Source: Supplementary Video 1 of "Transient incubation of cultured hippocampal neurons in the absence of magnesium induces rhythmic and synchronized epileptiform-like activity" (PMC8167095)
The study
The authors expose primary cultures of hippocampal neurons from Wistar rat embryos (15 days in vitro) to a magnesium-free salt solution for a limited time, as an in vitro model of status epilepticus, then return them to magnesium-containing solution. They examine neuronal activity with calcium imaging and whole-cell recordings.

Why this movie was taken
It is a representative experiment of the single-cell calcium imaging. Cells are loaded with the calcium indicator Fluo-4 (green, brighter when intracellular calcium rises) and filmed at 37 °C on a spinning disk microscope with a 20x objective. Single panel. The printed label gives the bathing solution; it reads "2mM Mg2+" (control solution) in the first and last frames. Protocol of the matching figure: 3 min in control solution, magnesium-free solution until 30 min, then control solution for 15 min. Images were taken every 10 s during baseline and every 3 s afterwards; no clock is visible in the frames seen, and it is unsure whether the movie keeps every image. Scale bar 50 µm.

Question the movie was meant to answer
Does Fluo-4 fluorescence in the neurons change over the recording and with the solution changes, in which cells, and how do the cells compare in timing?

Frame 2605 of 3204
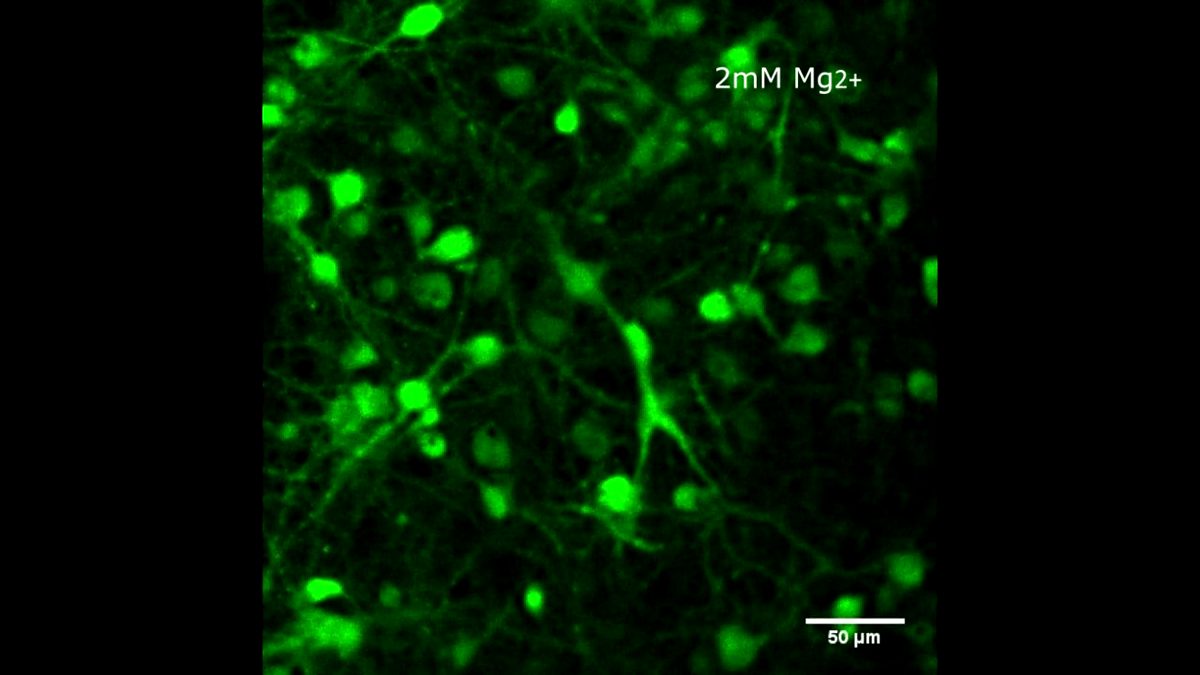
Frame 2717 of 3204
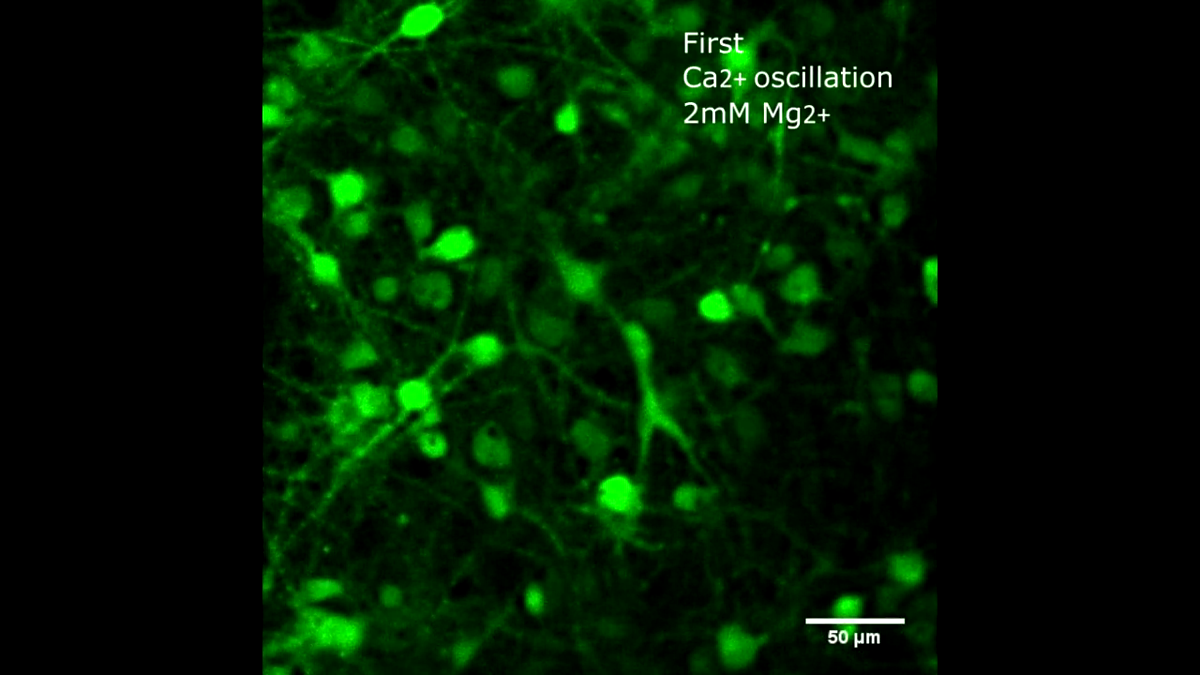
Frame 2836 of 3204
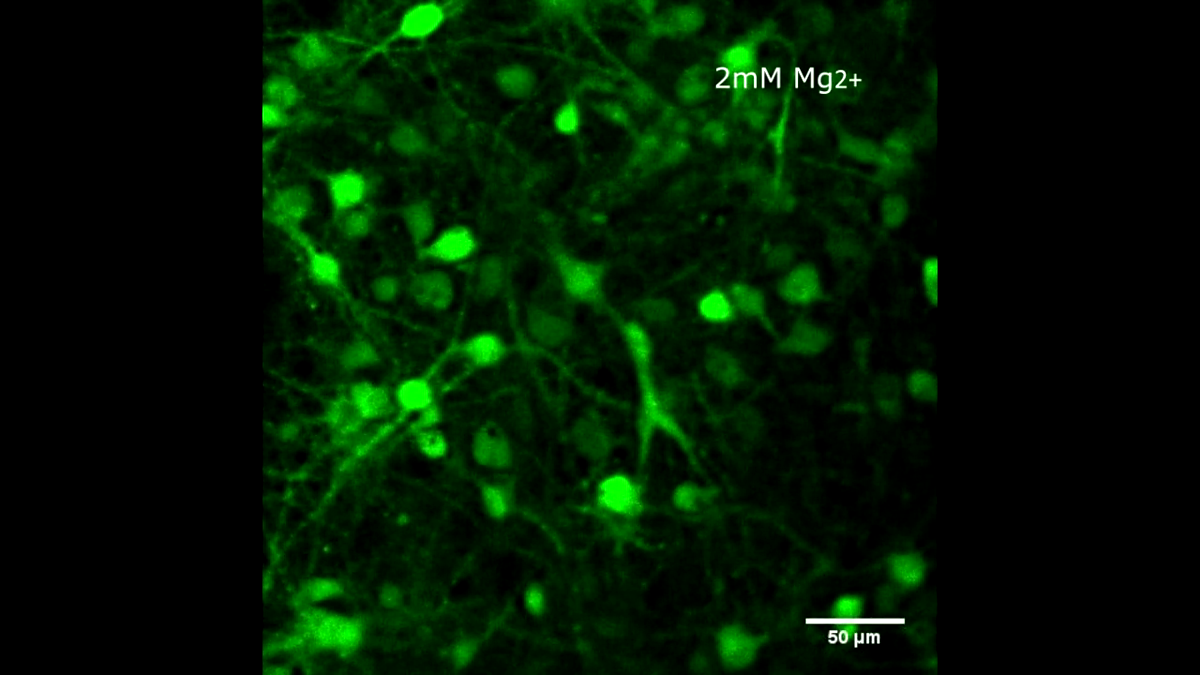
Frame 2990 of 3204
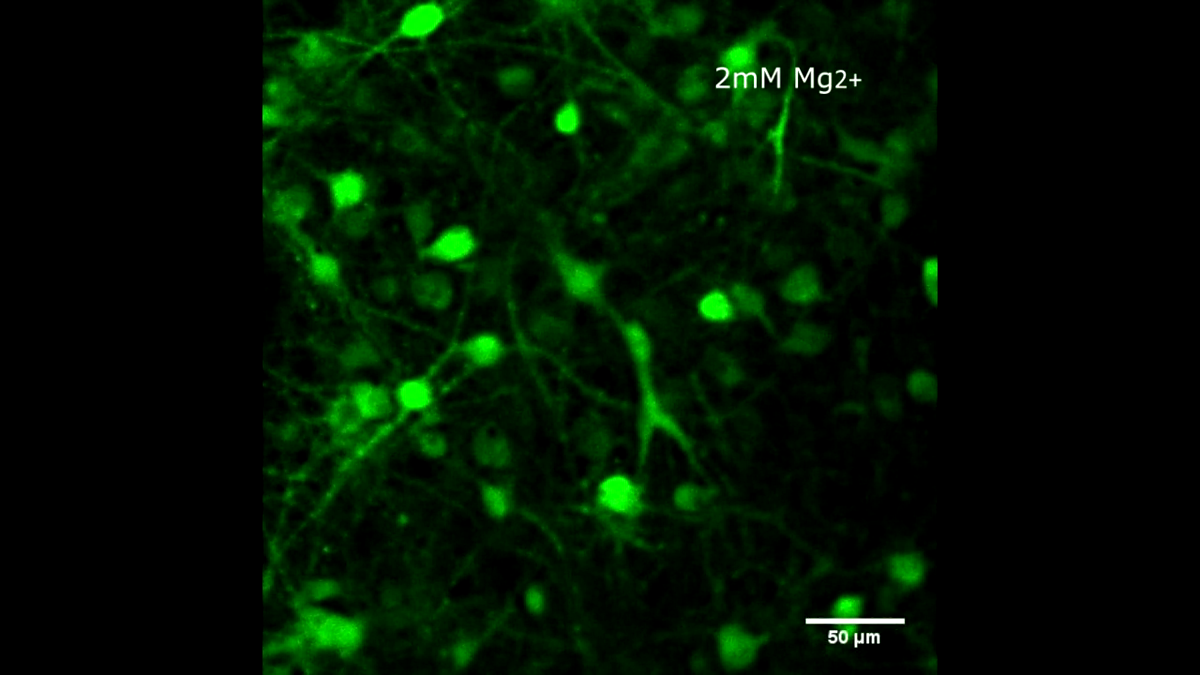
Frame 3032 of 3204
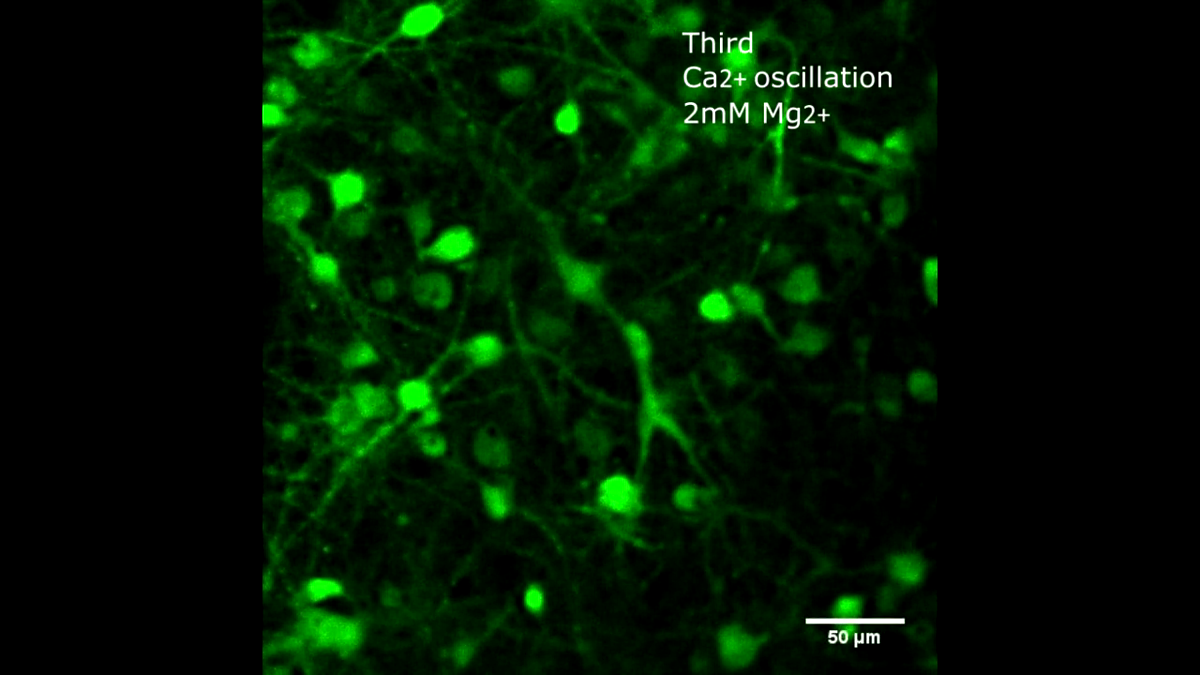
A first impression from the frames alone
After minutes of silence the network resumes volleys in 2 mM Mg2+ at nearly its former Mg-free spacing. Frames show: volleys near 2578, 2720, 2835 and 2998 are separated by about 142, 115 and 163 frames; the late Mg-free gaps were about 132-156 frames. The baseline in the same solution showed no comparable volley. Inference: Mg2+-free exposure left a lasting change that permits bursting, while the spacing is set by something that does not need tonically unblocked NMDA receptors, such as vesicle recovery or slow K+ currents. The authors' numbering starts at 2720, but the 2578 volley already falls in step with the later ones, so it may belong to the same series.

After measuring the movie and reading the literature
Magnesium returns, then network bursts resume after silence
After about half an hour without magnesium, these cultured neurons fall silent and then fire together four more times, a delayed rebound the paper already reports; the movie's 'back to magnesium' label was probably put on too late, and the match in burst spacing is too thin to build on.

What speaks against the finding comes first. No drug, longer baseline, unexposed dish or second movie is available, so the mechanism is untested. The spacing match depends on which Mg-free events are counted: mean gaps run from 109 to 201 frames as the recruitment threshold rises, against 140 after Mg. Only the late subset, 144 frames from five gaps, resembles the three Mg gaps.

The volleys themselves are real. When these magnesium-deprived hippocampal neurons are back in 2 mM Mg, four volleys start at frames 2581, 2725, 2839 and 3001. They recruit 83, 84, 84 and 80 of 106 somata; 75 join all four and 19 join none. The cell pattern repeats almost exactly (r 0.97-0.99), so the reader was right that the unnumbered 2581 volley belongs to the series. The preceding 575 frames hold no field-wide volley.

The label is probably late. The largest field step of all 533 is at frame 1921, beside a near-black frame; at the label flip near 2570 nothing comparable happens. Calcium baseline later lies lower in 79 of 106 cells, but this alone proves little: a control window in 0 Mg lowers 45 and a focus-like step 48. With the published cadence and the assumption that the movie spans the 45 min protocol, 1921 falls at 27.8 min and the flip at 36.4 min. The paper's traces show a jolt near 29 min, a pause and four events. Against this, those traces settle faster and pause about 3 min, while the movie would pause 8.8 min, though Figure 5D includes such latencies. I give a late label 80%.

The claim of a silent baseline is unsafe. A volley in 106 of 106 cells begins at frame 43, just as the label turns to 0 mM and before the larger field steps of the first exchange. Whether it came before the exchange I cannot decide. The paper states control dishes showed no oscillations.

The biology is already the paper's result: delayed, synchronous, TTX-sensitive events after Mg return, with bursts reduced significantly by CNQX but not APV. Longer low-Mg exposure is known to leave recurrent discharges. Elsewhere Mg and D-AP5 change burst rate, against a general rule that spacing ignores NMDA unblock.

The deciding experiment is a dish with a logged perfusion marker, a 20 min Mg baseline, and D-AP5 during the late volleys: unchanged gaps would support a recovery-set interval; longer gaps would refute it.

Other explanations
1. Label correct: silence arose in 0 Mg and re-addition at 2570 triggered the volleys. For: the label; 2581 follows within about 10 frames; slow baseline settling after 1921. Against: no field step or baseline change there (11 of 106 ROIs fall, 7 rise); the flip would sit at 36.4 min, not 30. 17%.
2. The 2581 volley is only a handling response, as numbering from 2725 suggests. Against: same ROI pattern and amplitude as the other three. 8%.
3. Spacing set by a recovery process independent of NMDA receptor unblock (vesicles, slow K+). For: equal means for late gaps at three of four thresholds. Against: three gaps in one dish, threshold dependence, no drugs; post-exposure bursts trend down with APV; elsewhere 395 bursts in 0.8 mM and 967 in 0 mM Mg, and D-AP5 lowers burst frequency. Untested; about 10%.
4. This culture already burst in 2 mM Mg, so exposure did not create the ability. For: the frame-43 volley (106 of 106 ROIs) precedes the larger field steps of the first exchange (0.25 px at 31-67, 0.72 px at 91), would fall near 2 min on the inferred clock, and resembles the Mg volleys (r 0.83-0.86). Against: the label reads 0 mM; a smooth field shift starts by frame 37-43; brightening may itself move the registration; control dishes never oscillated (Fig. 3A). About 50% that this one volley preceded the exchange.
5. Focus, display or bleaching artefact. Focus-like steps are real and change baselines, but cannot make repeatable cell-specific volleys. 2%.

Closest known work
Nearest: PMC8167095 (source, opened): same experiment and same result. Left as new: only the gap comparison across the solution change (3 gaps against 5, one dish), which is not established, and a labelling remark.
PMC3510157 (opened): 3 h low Mg, recurrent epileptiform discharges 24 h later; same lasting change, later time scale, electrical recording.
PMC7407863 (opened): uses the low-Mg culture model and cites Sombati and DeLorenzo 1995 (that paper not opened).
PMC6742722 (opened): cortical network bursts persist under NMDA receptor block, but burst frequency falls with rising D-AP5; no Mg-free exposure first.
PMC5665536 (opened): Mg changes burst structure, 395 against 967 bursts; model sets gaps by astrocyte transmitter recycling.
PMC12562483 (opened): Mg-free cortical culture; SK activation and ouabain lower calcium-transient frequency; no return to Mg.

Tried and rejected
Taking 2570 as the solution change: unlikely, no field step or baseline change. Using the baseline fall alone to date the switch: rejected, because a 0 Mg control window (45 of 106 ROIs) and the 2057 step (48 of 106) also fall. Counting images by repeated frames: no near-identical pairs at 6-frame sampling. Using event width to tell 10 s from 3 s cadence at frames 43-49: sampling too coarse. Counting the 1927-1957 flickers as volleys: the 1927 pattern does not match any (r -0.11 to 0.15). Treating the 222-frame gap as one interval: a weak event at 1003 lies inside it. Six literature searches (checks include them) found no paper on unchanged burst spacing across Mg return; they cover only openly licensed titles and abstracts.

